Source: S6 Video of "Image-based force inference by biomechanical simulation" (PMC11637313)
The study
The authors develop a computer method that infers cell surface tension and other forces from cell shapes in early C. elegans embryos. To test it, they cut the actomyosin cortex of living embryos with a pulsed UV laser and film the cut cells.

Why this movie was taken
It is an example of a cortical laser cut, here in the cell AB (sample 220726-E6). Red is F-actin (Lifeact::mKate2) and green is non-muscle myosin II (NMY-2::GFP). It is a single panel showing one confocal z-slice focused on the cortex. The frame time is 1.36 s and the image is 26 µm wide; there are 41 frames, with no printed clock or scale bar. According to the methods, the laser is on for 500 ms along a 5 µm line (8 µm for zygotes), and the z-position is briefly shifted during the cut. The frame and position of the cut, and the exact embryo stage, are not stated for this movie. The cell partly visible at lower left is not named.

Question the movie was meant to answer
How does the cortex behave around a laser cut, and over what time?

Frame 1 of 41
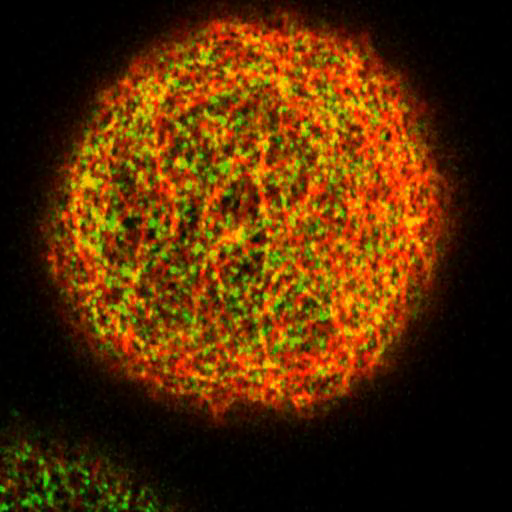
The cortex of AB is a thin actomyosin sheet beneath the plasma membrane, and here it appears intact and probably under tension. Lifeact marks its F-actin as a dense mesh with a few longer bundles, while NMY-2 sits in many small puncta spread through the mesh, probably myosin II minifilaments or small clusters of them. From other work, these motors pull on crosslinked actin filaments, and because the sheet is continuous and attached to the membrane, the pull becomes surface tension that helps set cell shape. Actin and myosin also turn over within seconds to tens of seconds, so the network can flow and repair itself.

The cut tests that tension: a stretched cortex should recoil from the line at a speed set by tension against viscous and frictional drag, and new assembly may then close the gap.

I see no elongated wound with retracted edges. Gaps of about a micron between bundles look like ordinary mesh irregularity. Myosin forms neither a contractile ring nor large foci, so no furrow is evident in this plane. F-actin is denser on the flank facing away from the unnamed neighbour, though the curved surface crossing the slice may contribute. That neighbour shows relatively more NMY-2 than F-actin signal.

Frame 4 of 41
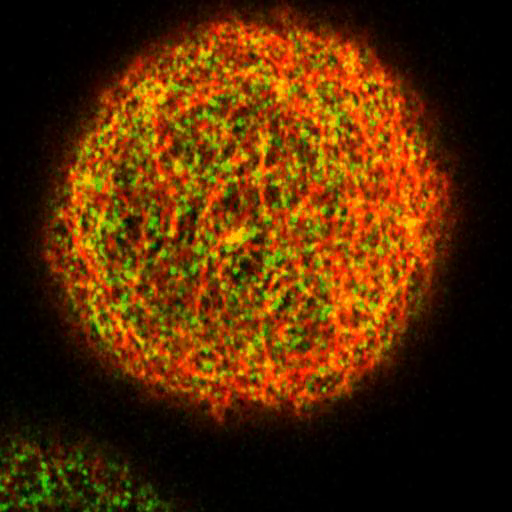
AB's cortex is still continuous and mechanically balanced over these 4 s. The longer F-actin bundles keep their positions and spacing, with no coordinated movement away from a line, so I see no sign that the laser has cut yet. A tensed sheet can stay still like this because the pull on each patch is matched by its surroundings; stillness alone doesn't reveal how large the tension is.

On a finer scale, many NMY-2 puncta and short F-actin segments change from frame to frame, through turnover, small movements or slight focus changes that cannot be separated here. One short central cluster where F-actin and NMY-2 overlap persists and looks slightly more compact, perhaps myosin gathering filaments locally. The mesh gap beside it persists without lengthening, which supports ordinary network irregularity rather than a wound. These frames give a short baseline for judging later recoil.

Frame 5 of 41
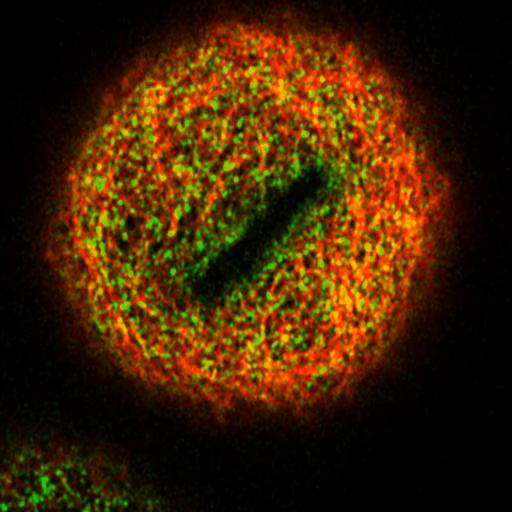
The laser has now hit AB's cortex. Between these frames, at most 1.36 s apart, both F-actin and NMY-2 vanish from a straight slit about 9 µm long and 1.5 µm wide. The slit exceeds the 5 µm line in the methods, probably because a longer line was used or damage spread: the cortex just beyond its ends has not pulled back.

Severed filaments can no longer carry tension across the slit, so its edges should be pulled apart. Yet features about 2 µm to either side have parted by only about 0.06 µm, so nearly all of this first gap is probably direct ablation and bleaching rather than recoil. The central actin-myosin cluster, beside the slit, is lost. About 1 µm from the slit's midline Lifeact has fallen by roughly 70% but NMY-2 by only about 35%, making the F-actin-poor zone about 3 µm wide. This may reflect F-actin loss or stronger mKate2 bleaching; myosin has not been recruited there. Both markers also dim by about a tenth in the uncut neighbour, so a slight imaging or focus change, not cell-wide cortex loss, explains AB's general dimming. AB keeps its round outline, with no visible sign of rupture. Further widening, with the flanks moving outward, would show release of tension.

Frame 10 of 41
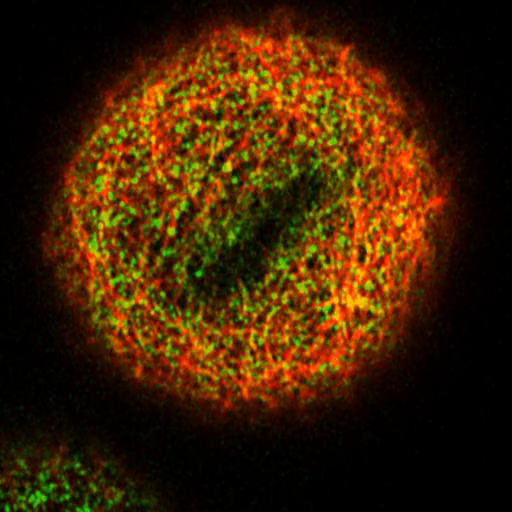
AB's cortex recoils only slightly over these 6.8 s, and the cut is starting to refill. Features about 2 µm to either side part by a further 0.18 µm or so, nearly all in the first 4 s at roughly 0.05 µm/s and mostly on the F-actin-rich flank. Beyond 4 µm the parting is less than half as large, and cortex past the slit's ends is drawn slightly toward it. Released tension is therefore absorbed locally, perhaps by drag and the surrounding intact mesh. Most of the movement visible at this distance follows the first post-cut frame, rather than preceding it. In cut E cells at the eight-cell stage, the gap likewise reaches its maximum after 3–5 s [PMC8484649].

Faint NMY-2 and F-actin signal then spreads into the slit, reaching about a quarter and a sixth of their pre-cut levels, so it becomes dim rather than empty and its edges look ragged. Because no flank moves inward, the edges are not being drawn together. New filament assembly and myosin binding are probable, but unbleached protein diffusing in could look similar at first. A single NMY-2 punctum brightens at one end, yet neither marker builds a continuous contractile ring around the cut. AB keeps its outline, which still argues against major membrane rupture.

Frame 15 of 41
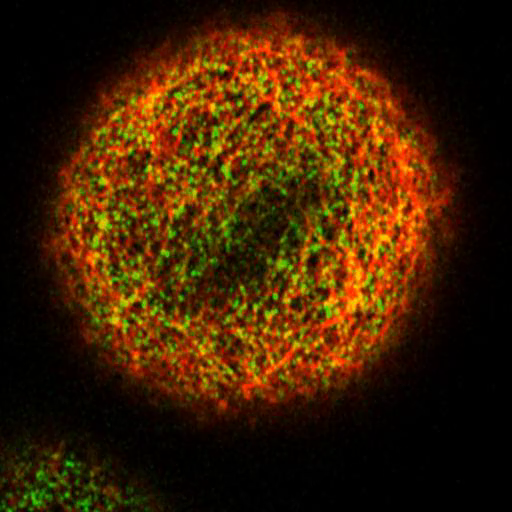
AB is now rebuilding cortex inside the cut, apparently in place. By about 14 s after the first post-cut frame, the sharp slit has become a dim patch with blurred edges, filling the F-actin-poor zone about 3 µm across. F-actin returns as faint mesh with a few thin strands, to about 30% of its pre-cut level, and small NMY-2 puncta reappear among it, with signal highest toward the two ends. This texture favours new filament assembly and myosin binding over diffusion of unbleached protein alone, though some puncta could have drifted in from the edges.

The flanking mesh shows no sustained movement either outward or inward across the cut, so recoil is essentially over and purse-string closure remains unsupported. NMY-2 still forms no rim, and the bright punctum noted earlier is no longer distinct. The refilled mesh is sparse, so it probably carries less tension than its surroundings, but the images can't measure that.

Farther away, a long F-actin bundle becomes clearer roughly parallel to the cut; it could reflect altered stress or ordinary remodelling.

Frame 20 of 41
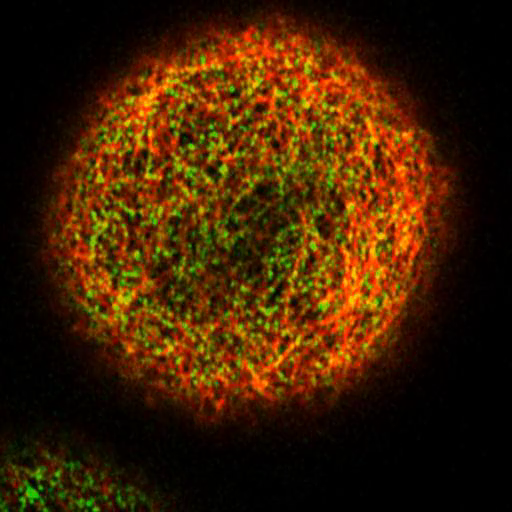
AB keeps rebuilding its cortex in place, and by about 20 s after the first post-cut frame the new material is a recognisable network rather than haze. Thin F-actin strands now cross the depleted patch, with small pores between them and faint NMY-2 puncta scattered along and among them. The change is gradual, both markers reaching a little over 40% of their pre-cut levels, and the patch stays dimmer than its surroundings.

The whole visible cortex of AB begins to drift slowly, by 0.1–0.2 µm over these 6.8 s. A pore and a short F-actin strand on the F-actin-rich flank therefore shift toward the cut, but the opposite flank shifts the same way, away from it. The neighbouring cell moves similarly, so this is mostly the embryo shifting. The two flanks approach each other by only about 0.05 µm, far too little to close the cut. This further favours local filament assembly and myosin binding over closure by contraction, although short filaments could still spread in from the edges. The flanking strand becomes longer and clearer, perhaps by gathering or aligning filaments, but other bundles also sharpen far from the cut, so a wound-specific response is not established. Myosin still forms no rim. The thin mesh may already bridge the cut, but whether it bears normal tension is unknown.

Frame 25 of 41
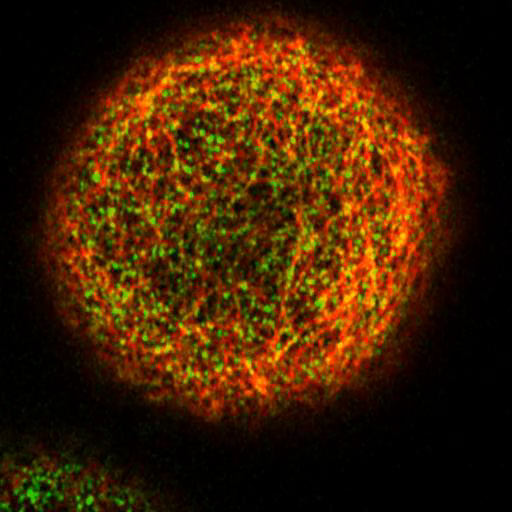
AB continues to thicken the replacement cortex, and by about 27 s after the first post-cut frame the cut is more a thin part of the mesh than a gap. Fine F-actin strands, several running obliquely, now cross the middle of the patch with small NMY-2 puncta among them, and both markers reach about half their pre-cut levels. The patch remains dimmer than its surroundings, with a few dark pores toward the end away from the neighbour. Filling is gradual, as expected if actin assembly and myosin binding restore the sheet piece by piece, although recovery from bleaching could contribute. Cortex 2–4 µm from the cut dims over the same seconds, which also lowers the contrast of the patch.

On the F-actin-rich flank, the F-actin strand now extends farther along the cut and almost meets a bundle beyond it. It shifts by only 0.2–0.3 µm, mostly with the continuing drift that carries both flanks and the neighbour the same way, and one small pore beside it fills while another persists. Local remodelling therefore fits better than inward pulling of this flank. The flanks have come back together by about 0.1 µm since their widest separation, so a slight relaxation accompanies the filling. Myosin still forms no rim. NMY-2 puncta and F-actin bundles also look more distinct far from the cut, so cell-wide remodelling or a slight focus change may contribute to the strand's sharpening.

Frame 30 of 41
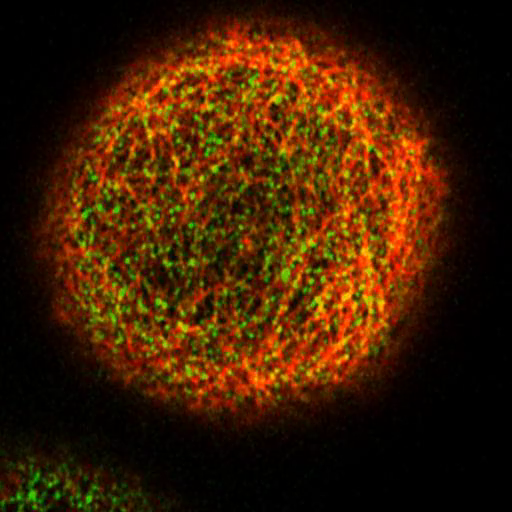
AB's replacement cortex is now remodelling more than it is thickening. By about 34 s after the first post-cut frame, the cut region is still a dim, fine mesh of thin F-actin strands and small NMY-2 puncta, with only a small net gain over these 6.8 s. The sharpest pore toward the end away from the neighbour becomes less distinct, but small pores persist elsewhere, and a compact F-actin spot appears within the patch and lasts for the final few frames. Along the cut, the middle now holds more F-actin than the stretches to either side of it, so refilling is patchy. Filaments are probably being added and lost together while the sheet remains thin.

On the F-actin-rich flank, the long F-actin strand breaks up within a few seconds, and an oblique bundle about 4 µm long becomes clear there, with an NMY-2 cluster at its inner end. The strand was therefore transient, not a lasting cable along the wound. Myosin may be realigning filaments into the new bundle, though turnover could produce the same exchange. Both flanks drift together by about 0.1 µm with no further approach, and myosin forms no rim.

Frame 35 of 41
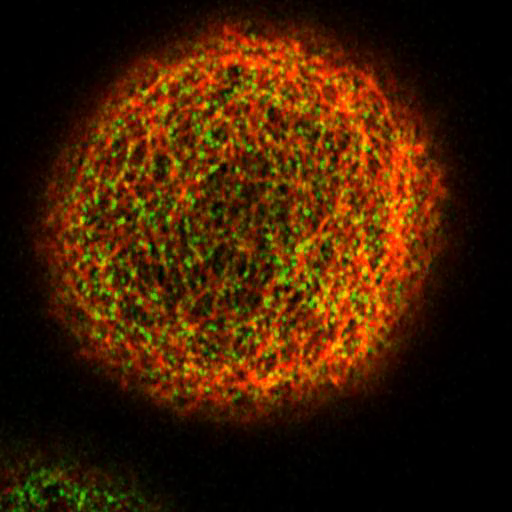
AB's cut region stays a thin, constantly exchanging mesh, and its recovery has levelled off. About 41 s after the first post-cut frame, fine F-actin strands and small NMY-2 puncta fill it at just over half of their pre-cut levels. The dim area is no longer slit-shaped: NMY-2 within about 2 µm on both sides has declined, so the cut merges into a broadly thin-looking centre of AB's cap. The compact F-actin spot seen earlier fades, and small pores change from frame to frame. Actin in such cortices usually turns over within tens of seconds, so lingering bleached filaments alone seem an unlikely cause of the dimness. The rebuilt sheet may hold less actin, although a slice slightly below the cortex at the centre of the dome would also look dim, and would explain why uncut cortex dims too.

On the F-actin-rich flank, the oblique bundle loses its inner part within a few seconds, leaving a short F-actin strand with NMY-2 clusters near its inner end. It too was transient, perhaps through filament loss or local contraction. The flanks keep drifting together without approaching, and myosin forms no rim, which again favours rebuilding in place.

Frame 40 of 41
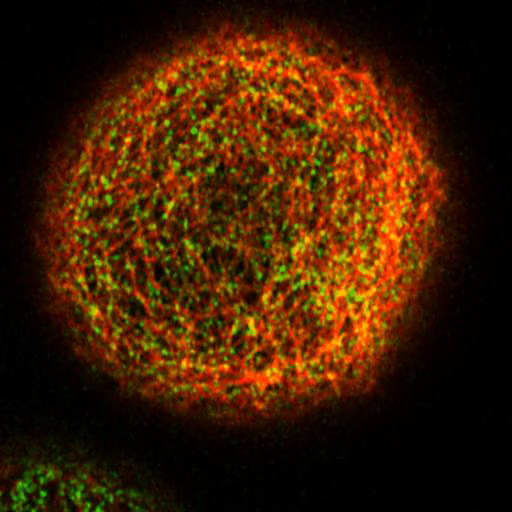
AB's cut region has settled into a thin, exchanging mesh. About 48 s after the first post-cut frame, fine F-actin strands and NMY-2 puncta still span it; F-actin has gained slightly over these 6.8 s while NMY-2 has not. The cut lies within a broad dim centre of AB's cap and no longer stands out from the mesh within about 2 µm. AB's outline barely changes, so a large focus shift is unlikely, though the dome's curvature may add to the dimness. Assembly and loss are probably near balance.

The clearest change is away from the wound: both markers rise by roughly a tenth toward AB's F-actin-rich margin. Local accumulation of actomyosin could cause this, as could a slight tilt of the cell relative to the slice. On the F-actin-rich flank of the cut, the remaining strand briefly links with the NMY-2 clusters into an oblique line about 5 µm long, then fragments again. Its return along nearly the same path suggests that some filaments or motors persisted there. A small actin-myosin cluster also appears in the last two frames, several microns from the cut, so remodelling isn't confined to the wound. The edges still neither close inward nor gather a myosin rim, leaving in-place rebuilding as the best explanation, with its tension unmeasured.

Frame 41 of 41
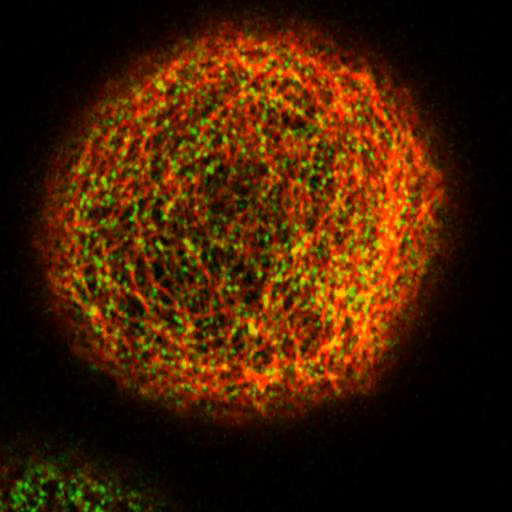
AB's cortex does not visibly change state in this last 1.36 s. The rebuilt patch, now about 49 s after the first post-cut frame, is still a thin F-actin mesh dotted with NMY-2, within a broad dim centre of AB's cap. Individual puncta differ between the two frames while the larger bundles hold their places, which is no more than the usual flicker from turnover, small movements and noise.

Taken together, the cortex was cut within one frame interval, its flanks recoiled by about 0.25 µm, mostly within 4 s of the first post-cut frame, and the slit refilled over roughly half a minute to about half its pre-cut signal before levelling off. The flanks came back together by only 0.1–0.15 µm and myosin never formed a rim, so local assembly of actin and binding of myosin probably did most of the repair. The limited recoil doesn't establish low tension, because the earliest movement could fall between frames and drag is unknown. Whether the patch regained normal tension would need a second cut to test.

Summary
AB's cortex is a thin sheet in which NMY-2 motors pull on crosslinked F-actin. From other work, this pull produces surface tension, while rapid turnover lets the sheet remodel. For the first 4 s the mesh stayed continuous and its larger bundles held their places. Between 4.1 and 5.4 s the laser removed both markers from a slit about 9 µm long and 1.5 µm wide, with F-actin depleted over about 3 µm. Features 2 µm from the cut then recoiled apart by about 0.25 µm in all, mostly in the first 4 s after the first post-cut frame, while bundles farther out barely moved. By 12 s faint F-actin and NMY-2 signal was returning, by 26 s thin strands crossed the patch, and by about 40 s refilling had largely levelled off at about half the pre-cut signal. By then the dim area was a broad centre of AB's cap rather than a slit, because nearby cortex had dimmed too. From about 20 s the whole cortex drifted slowly, largely together with the neighbouring cell. AB stayed round, the flanks came back together by only 0.1–0.15 µm and myosin formed no rim. Local actin assembly and myosin binding therefore probably did most of the repair, although bleaching recovery and short-range spread could contribute.

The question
The movie answers partly. Frames 4 and 5 bracket the cut. The 1.5 µm gap seen at once is mostly ablation and bleaching, since the flanks had parted by only 0.06 µm; they then parted at about 0.05 µm/s until roughly frame 8. Frames 10 to 25 show gradual refilling with very little inward return of the flanks, and frames 30 to 41 show a plateau, about 34 to 49 s after the first post-cut frame. This fits cuts in E cells at the eight-cell stage, where the gap is widest after 3–5 s and repaired after about 25 s [PMC8484649]. The true initial recoil speed remains uncertain, because the exact moment of the cut within its interval is unknown and the edges themselves were ablated. Tension before the cut or after repair cannot be derived from these frames alone.

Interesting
First, Lifeact is much weaker than NMY-2 along the cut edges from the first post-cut frame. The same rim appears at once in the cut zygote, ABpr and ABpl videos, so it belongs to this kind of cut rather than to AB. Fast F-actin loss or stronger mKate2 bleaching could cause it; I favour bleaching, with low confidence. Swapping the fluorophores, with bleach-only controls, would test this.

Second, the cut stays at roughly half its pre-cut signal for more than 40 s, longer than the roughly 30 s cortical turnover time given for the zygote [PMC6226289]. Assembly may have settled at a lower local density, perhaps because nucleators or their membrane regulators were damaged. Confidence is low, since uncut cortex within a few microns also dims, so the dome's curvature, focus or a cell-wide change may contribute. Z-stacks, a membrane marker, tagged formin CYK-1 and a second cut would help.

Third, AB becomes more lopsided: both markers fall by about a tenth (F-actin) to a quarter (NMY-2) on the side facing the neighbour between frames 5 and 41, while the F-actin-rich margin holds its level and rises over the last frames. Actomyosin could be redistributing, perhaps with cell-cycle progress, or AB could be tilting slightly relative to the slice. The change is clear, but its cause is not. Uncut, stage-matched embryos imaged as full stacks would separate these.

